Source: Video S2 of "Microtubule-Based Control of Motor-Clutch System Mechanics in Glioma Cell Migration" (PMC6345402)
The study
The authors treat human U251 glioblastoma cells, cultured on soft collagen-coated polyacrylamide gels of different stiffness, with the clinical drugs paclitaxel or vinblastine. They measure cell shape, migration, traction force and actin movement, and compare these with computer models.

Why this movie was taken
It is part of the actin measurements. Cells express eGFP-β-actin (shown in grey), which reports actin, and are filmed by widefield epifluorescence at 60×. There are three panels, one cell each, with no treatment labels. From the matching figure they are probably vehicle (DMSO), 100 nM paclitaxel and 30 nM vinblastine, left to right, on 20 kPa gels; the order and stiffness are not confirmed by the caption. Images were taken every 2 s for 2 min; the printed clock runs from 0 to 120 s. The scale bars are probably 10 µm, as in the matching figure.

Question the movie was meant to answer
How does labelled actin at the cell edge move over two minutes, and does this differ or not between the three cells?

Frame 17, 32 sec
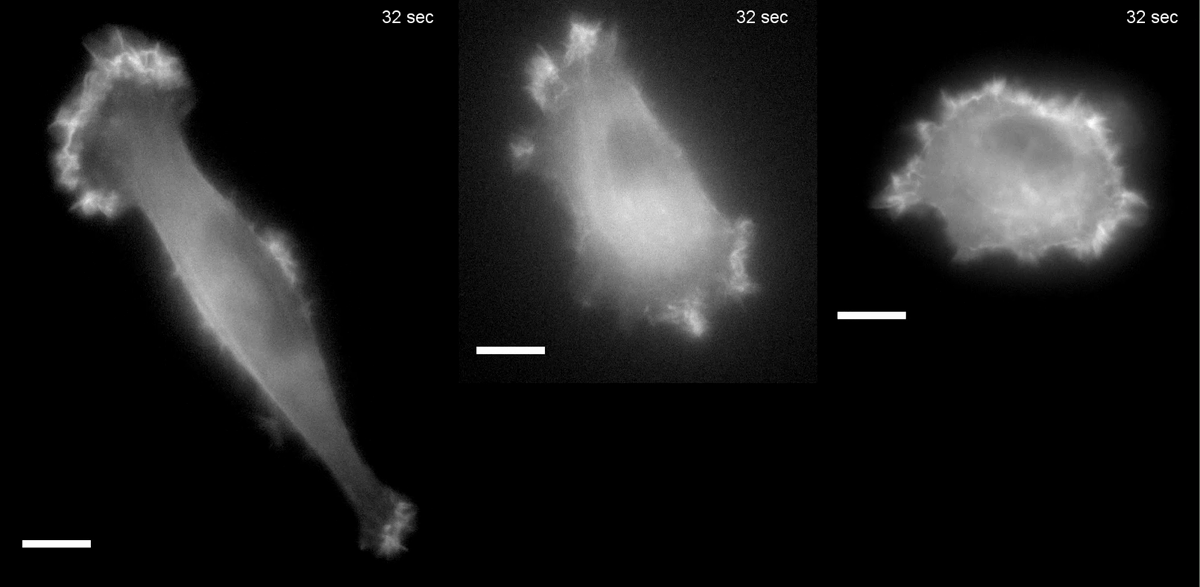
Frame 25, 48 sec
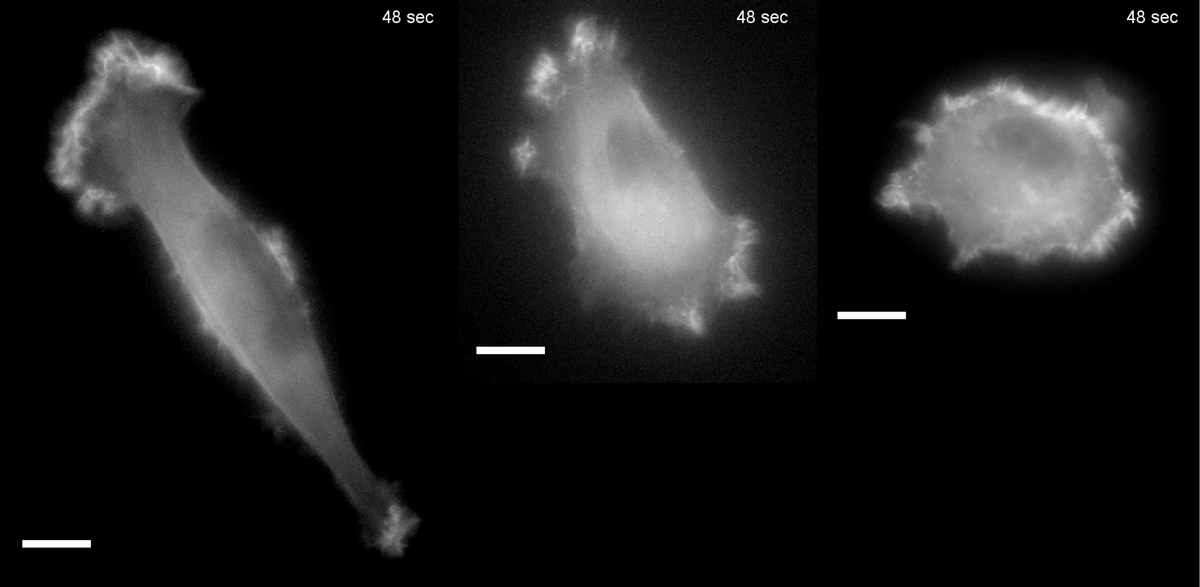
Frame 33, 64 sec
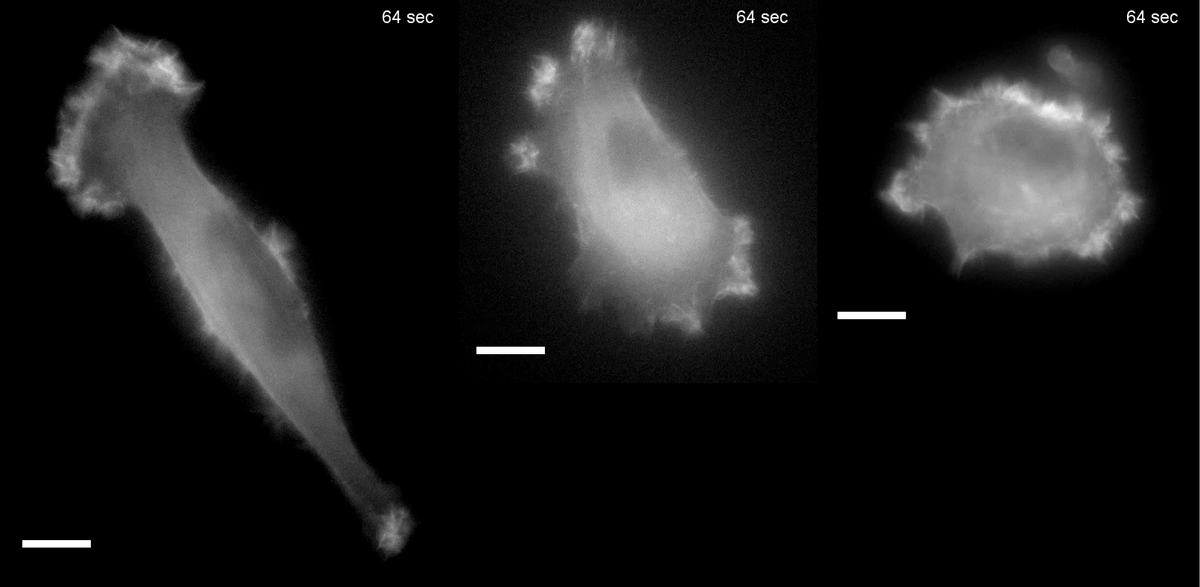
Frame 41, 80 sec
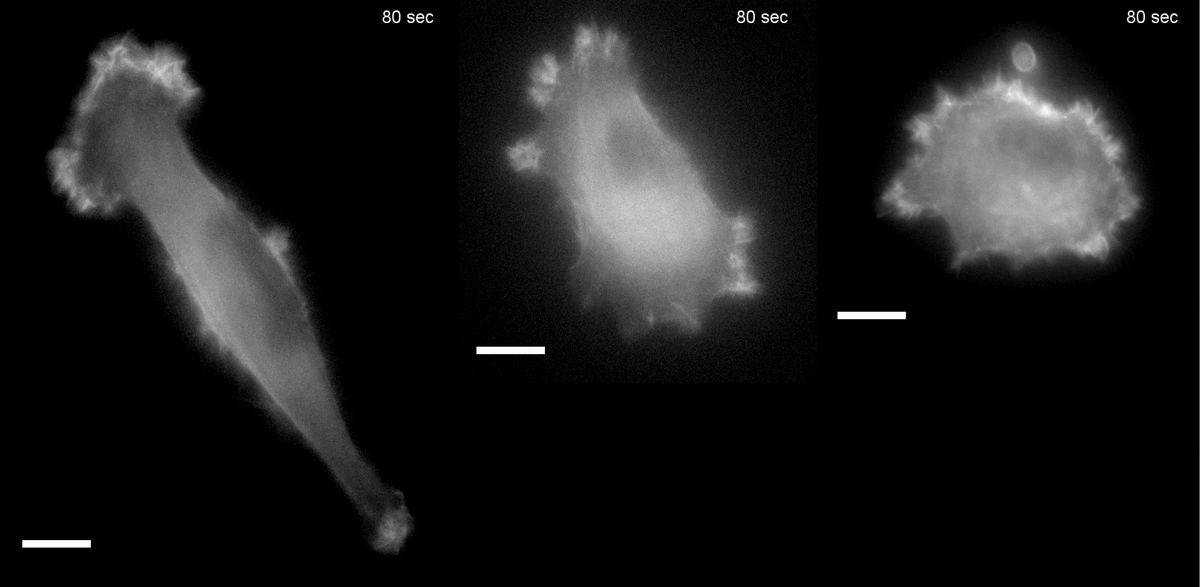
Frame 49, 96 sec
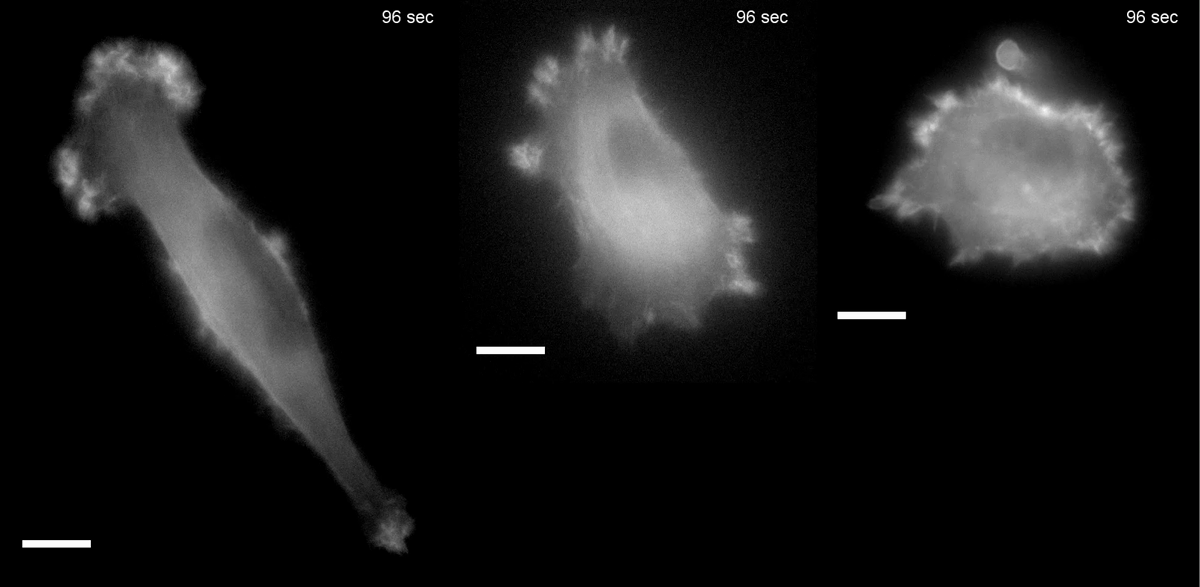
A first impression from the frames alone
A hazy membrane protrusion becomes two eGFP-actin-rimmed lobes joined by a narrow waist. Frames: haze beside the shoulder brightens, becomes a bulge by 48 s and a finger by 64 s. A rimmed rounded body is seen by 80 s, and a second lobe across a waist by 112 s, with a blurred wedge leading back toward the shoulder. Known: blebs start with little cortex and then recruit actin, and membrane tubes under tension can bead into linked lobes. Inference: this may be a long tethered bleb, or a beaded tube with its own cortex, rising above the gel while the adherent margin keeps ordinary spikes. Two protrusion modes in one cell would matter for a study of microtubule drugs, because microtubule loss can raise Rho activity and contractility. The treatment is unconfirmed and there is one cell. A folded upper-surface sheet tilting into focus remains possible.

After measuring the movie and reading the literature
Lobed actin-rimmed finger moves beside glioma cell
Beside one compact glioma cell, probably treated with vinblastine, a knobbly finger about 4–5 micrometres wide and outlined by actin comes into the microscope's focus over about 90 seconds; it looks like a chain of ordinary blebs, but where it is attached, whether it grew and whether the drug caused it are untested.

The structure is real, but it is one event in one of three cells, and attachment, growth, mechanism and drug dependence could not be tested: there is no z-stack, membrane dye, inhibitor or replicate.

Beside the upper right shoulder of the compact cell a blurred patch appears at about 30 s, takes an outline at 46–48 s, becomes a finger by 56–62 s, a rimmed ellipsoid at 70–92 s, and finally two sharp lobes with a blurred third at 112–120 s. The cell body stays registered to 0.2 px and its spiky margin keeps its sharpness, so drift, splicing and focus drift do not account for it.

The first reader saw one body become two lobes. By eye, a constriction is already there in all five straightened frames from 48 to 64 s. The automatic measure is weaker: it separates two lobes in one of six early frames, and from 70 to 92 s only the tip is visible. I infer that a lobed finger above the focal plane swings leftwards and lies down into focus; the light outside the cell sweeps continuously round the margin. Some growth is likely as well: the tip radius rises from 2.0 to 2.5 µm at 96–108 s, after the edge has stopped sharpening, light above the shoulder rises, and projected lobe spacing goes from 2.7 to 7.5 µm. One plane cannot separate growth from tilt.

The actin rim is real but its appearance cannot be read as actin recruitment, because the edge narrows from about 0.7 to 0.5 µm at the same time, as focusing alone would do.

Smooth round contours, even lumen and a thin rim suit a chain of blebs better than a ruffle. The tip moves at 0.33–0.40 µm/s until 80 s, against about 0.1 µm/s for the paper's retrograde flow. A loose fragment or neighbour's process remains possible because the base is never in focus.

Fig 3E shows this cell as 30 nM vinblastine on 20 kPa, with its kymograph on the opposite side. Text searches found no mention of blebs. The nearest paper I opened, PMC7339229, shows vinblastine-class drugs causing blebs in endothelial cells. Against a drug link here, the vincristine blebs in PMC3522013 needed 15 µM, and colchicine blocked substance P-induced blebs in U373MG cells.

Verdict: a confirmed single event of a known kind. A z-stack showing the base, and blinded bleb counts per treatment, would settle what remains.

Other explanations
(1) Bleb or tube that truly lengthens and acquires lobes during the movie, about 20%. FOR: projected spacing 2.7 to 7.5 µm; tip radius rising at 96–108 s after edge width has levelled; rising light in the box. AGAINST: constriction by eye already at 48 s; tilting flat would also raise projected spacing, and an opening waist can bias a circle fit. (2) Loose fragment, apoptotic chain or neighbour's process, about 15%. FOR: base unseen; moves freely and slows as it reaches the margin. AGAINST: emerges beside the shoulder and a blurred wedge leads back that way; lumen about 85–95 grey levels above background against 138–145 for the cell is compatible with the same transfected cell, but does not prove it. (3) Folded dorsal ruffle seen edge-on, about 5%: dorsal ruffles do tilt, but closed round contours and three lobes speak against. (4) Focus drift, codec or display artefact, below 1%. For the rim alone, new cortex assembly and simple focusing are not separated.

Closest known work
Nearest opened: PMC7339229 (passages): microtubule depolymerisers including vinblastine induce blebs in endothelial cells, paclitaxel does not; GEF-H1/Rho/ROCK. Same: drug class, blebs. Differs: endothelial cells; the passages read do not describe a swinging multi-lobed chain. What is left as new is only the form of one event in one U251 cell. PMC3522013 (opened, passages): 15 µM vincristine gives non-apoptotic blebs in MKN45 cells, 0.1 µM only reduces protrusions; the high dose weakens an attribution to 30 nM vinblastine. PMC2808253 (opened, passages): nocodazole-treated T cells extend successive blebs, ROCK dependent. PMC3179504 (opened, passages): colchicine blocks substance P-induced blebs in U373MG astrocytoma cells, a counter-example. PMC6733836 (abstract only): silver induces blebs in U251. PMC4490561 (abstract only): beads-on-a-string protrusions in apoptotic monocytes. PMC9337749 (opened; search words found only references). PMC2064524 and PMC2242177 could not be opened, so cortex regrowth in blebs is used here as established knowledge.

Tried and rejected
Off-cell light total with a union cell mask, to test conservation of material: it fell from 43–49 to 25 and rose to 34, against conservation, but the mask probably absorbed the in-focus finger and background is clipped to zero in about 30–65% of the area, so it decides nothing. First automatic lobe tracker locked on to the cell margin; replaced by eye-seeded circle fits and local maxima, which failed to separate two lobes in 5 of 6 early frames. Rim timing as a measure of cortex assembly: rejected, edge sharpness changes at the same time. S1 vinblastine panel as a replicate: too coarse in space and time. Sharpness peaks at frames 21, 41 and 61 treated as compression.

